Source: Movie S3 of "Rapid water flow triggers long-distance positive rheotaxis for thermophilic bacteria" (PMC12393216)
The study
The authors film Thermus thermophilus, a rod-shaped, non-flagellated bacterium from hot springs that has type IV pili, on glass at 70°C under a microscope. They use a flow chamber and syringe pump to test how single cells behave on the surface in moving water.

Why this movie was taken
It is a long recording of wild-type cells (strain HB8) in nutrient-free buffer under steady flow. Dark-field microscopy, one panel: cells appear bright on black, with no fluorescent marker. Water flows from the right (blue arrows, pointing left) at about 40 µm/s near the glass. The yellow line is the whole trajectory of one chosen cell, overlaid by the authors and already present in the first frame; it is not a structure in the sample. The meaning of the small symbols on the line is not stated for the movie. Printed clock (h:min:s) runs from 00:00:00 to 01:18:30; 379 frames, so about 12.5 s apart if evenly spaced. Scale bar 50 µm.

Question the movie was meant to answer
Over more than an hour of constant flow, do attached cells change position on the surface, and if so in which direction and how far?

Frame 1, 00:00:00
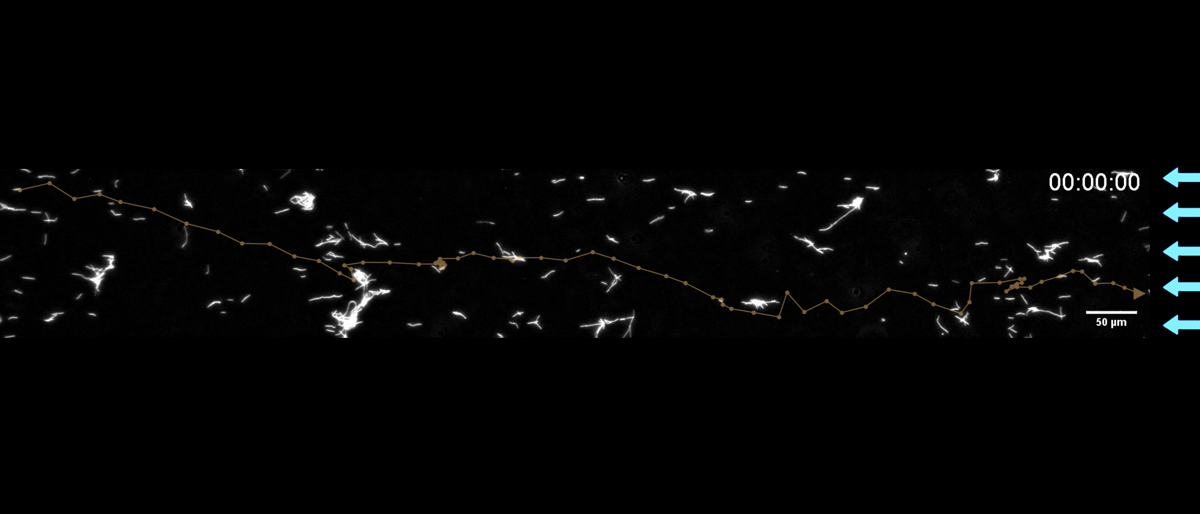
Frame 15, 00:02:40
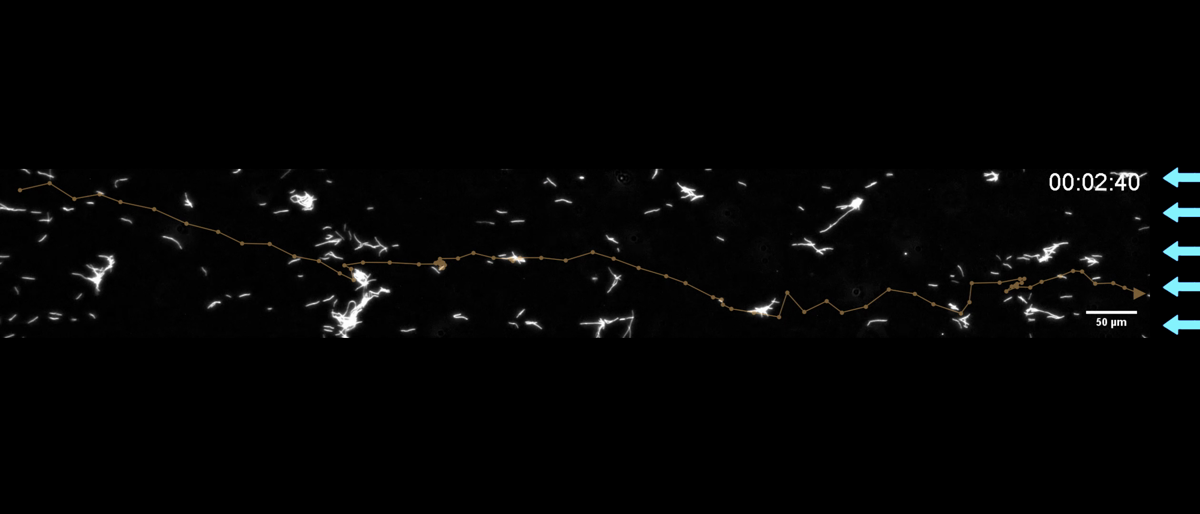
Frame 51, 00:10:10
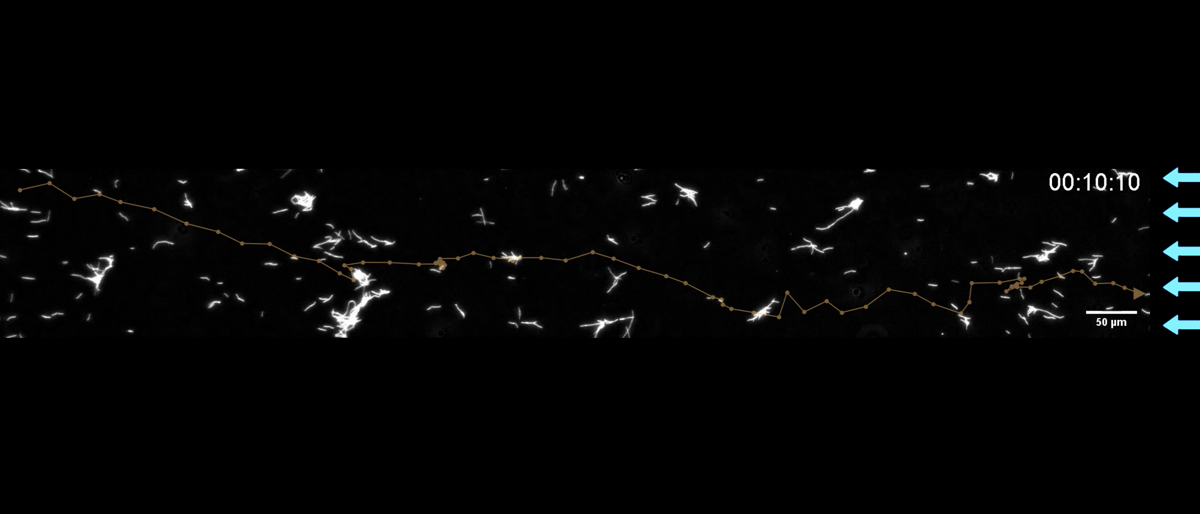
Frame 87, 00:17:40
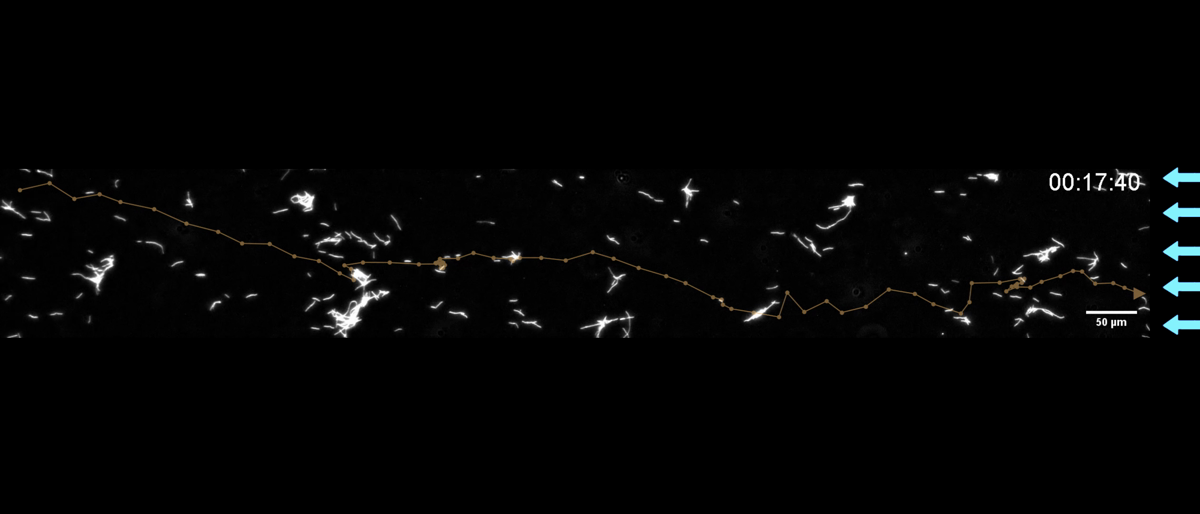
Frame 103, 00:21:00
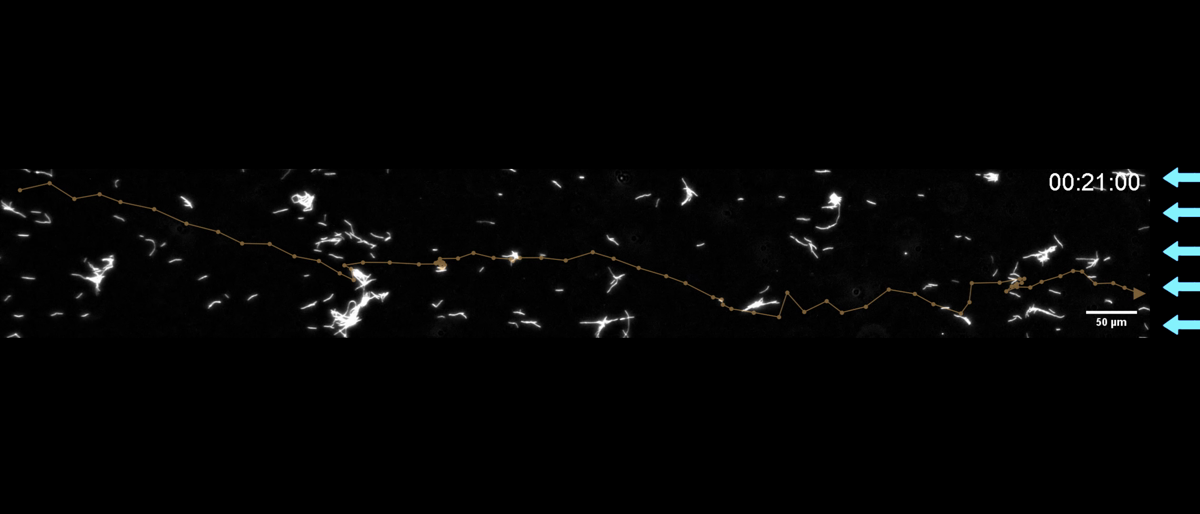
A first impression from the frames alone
Short rods go upstream and long rods tend to go downstream in the same current. The track counts in the summary give 46 upstream to 8 downstream for rods appearing shorter than 10 µm, and 13 to 24 for longer ones. Drag alone would not send the two classes in opposite directions. Possible causes (inference) are that short cells stand or tilt on one pole and align with flow, so that new pili grip ahead, while longer or two-cell rods lie flat with active poles at both ends. Apparent length may also be shortened by tilt, so the variable could be posture rather than size. At least one long two-part rod climbed beside the tracked cell, so length is not an absolute barrier. Tracks break on contact, so the counts are not fully independent.

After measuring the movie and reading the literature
Short-looking cells climb upstream, mostly by standing up
In flowing water, short-looking bacteria mostly crept upstream and long-looking ones mostly drifted downstream; the source paper already ties these directions to cells standing or lying flat, standing cells look short, and whether true length adds anything is unresolved.

The pattern the first reader saw is real. In the 78-minute movie, of 190 moving tracks, those looking shorter than 10 µm went upstream 98 times and downstream 12; longer ones 29 and 51. It survives changes of linking and threshold, joining of broken tracks (71:16 versus 23:47) and sampling in seven separate windows (38:7 versus 19:34). Drift over long tracks is about 1 µm. Tracks of 13-17 µm split evenly, so the title holds as a tendency only.

The split repeats in Movie S2 (121:24 versus 26:75), shows only a weak trend there before flow, and is absent in growth medium (3:3 and 8:4), although that control is small and differs in nutrients too.

S2 shows why short-looking cells climb. Some cells are bright compact ovals, others dim thin rods lying on the glass. With brightness as a marker, standing tracks went up 109 of 118 and flat tracks down 57 of 61; short flat rods also went down, 15 of 18. Cells measured while flat before flow mostly went down whatever their length (9 of 12 and 17 of 19). So apparent length partly reports tilt, as the first reader suspected.

Posture does not remove the length effect. Within standing, mixed and flat classes alike, upstream tracks remain shorter, and in a joint fit length keeps nearly all its weight. Either graded tilt leaks into projected length or true length matters. The pre-flow test, the only one largely free of tilt, has 31 movers and cannot decide. Cells bright before flow went down 12 of 15, which does not fit simple posture, though clumps may be among them. Posture could not be read in the main movie, and nothing here tests active pili at both poles.

The source paper states the main result: vertical cells move upstream at 17.1 µm/min and horizontal ones downstream at 9.3 µm/min (Fig. 1B, E, F). I found no analysis of direction against length there; its drag estimate uses 7 µm throughout. A shear model and a review from the same laboratory do not supply one in the passages read.

Verdict: a true observation whose main cause is most likely the posture difference already published. What remains is a modest question, whether long or dividing rods stand or climb less often; it needs length measured flat and posture measured in depth.

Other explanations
1. True length gates standing (long rods or chains stand less, then go down). For: standing share falls from 0.52 (<8 µm) to 0.17 (>=15 µm) by dim-frame length. Against: by pre-flow flat length it is flat, 0.20, 0.13, 0.16, 0.13, 0.14 (39 cells). About 35%. 2. True length also changes direction within a posture (more drag, or pili at both poles). For: residual length effect in all three posture classes, standing tracks >=15 µm 1:4. Against: short flat rods go down 15 of 18, and length there is projected. About 25%. 3. Tracking or stage artefact. Against: survives merging, thresholds, time windows; both directions in one field; disappears in growth medium with the same code. Below 5%. 4. Merged rods and clumps inflate the long class: some contamination likely above 13 µm; cannot by itself make the 7-13 µm step (inference). 5. Angle to flow alone: downstream rods lie more across it (S2 median 32° versus 10°; AUC 0.845 alone), but flat rods within 30° still go down 29 of 32. Angle does add to the fit (AUC 0.980). 1 and 2 overlap with posture, so figures need not sum to 100%.

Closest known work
Nearest opened paper: PMC12393216 (source). Same: the two directions in the same movies. Differs: sorted by posture by eye, not by length. Left as new: only the count that apparent length predicts direction, plus an open question about true length. PMC12024867 (opened, keyword passages): review from the same laboratory, vertical orientation as first step of rheotaxis; no length analysis in the passages returned. PMC6787227 (opened, keyword passages): model of rod twitching in shear, flipping about the pilus anchor, optimum near 0.1 Pa; aspect ratio appears only in the free-tumbling check. PMC9282661 (not opened, abstract opening only): Mycoplasma shape and rheotaxis. Six searches found no paper on rod length against direction under flow in Thermus.

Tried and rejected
Brightness as posture marker in S3: no separation, so posture was tested only in S2. Phase correlation in S2 gave up to 91 px shift, but follows the big clumps; an object unmoved for 144 frames argues against stage drift weakly, as it may be dust on the optics. The large clump and long flow-off tracks already lean downstream before flow (33 of 49 at >=10 µm), so slight drift, residual flow or clump pull is possible. First S4 script failed on the scale bar; the rerun worked (small tracks count, 39 in growth medium, with some bright aggregates among the long ones). Posture labels come from saturated brightness, not checked cell by cell.

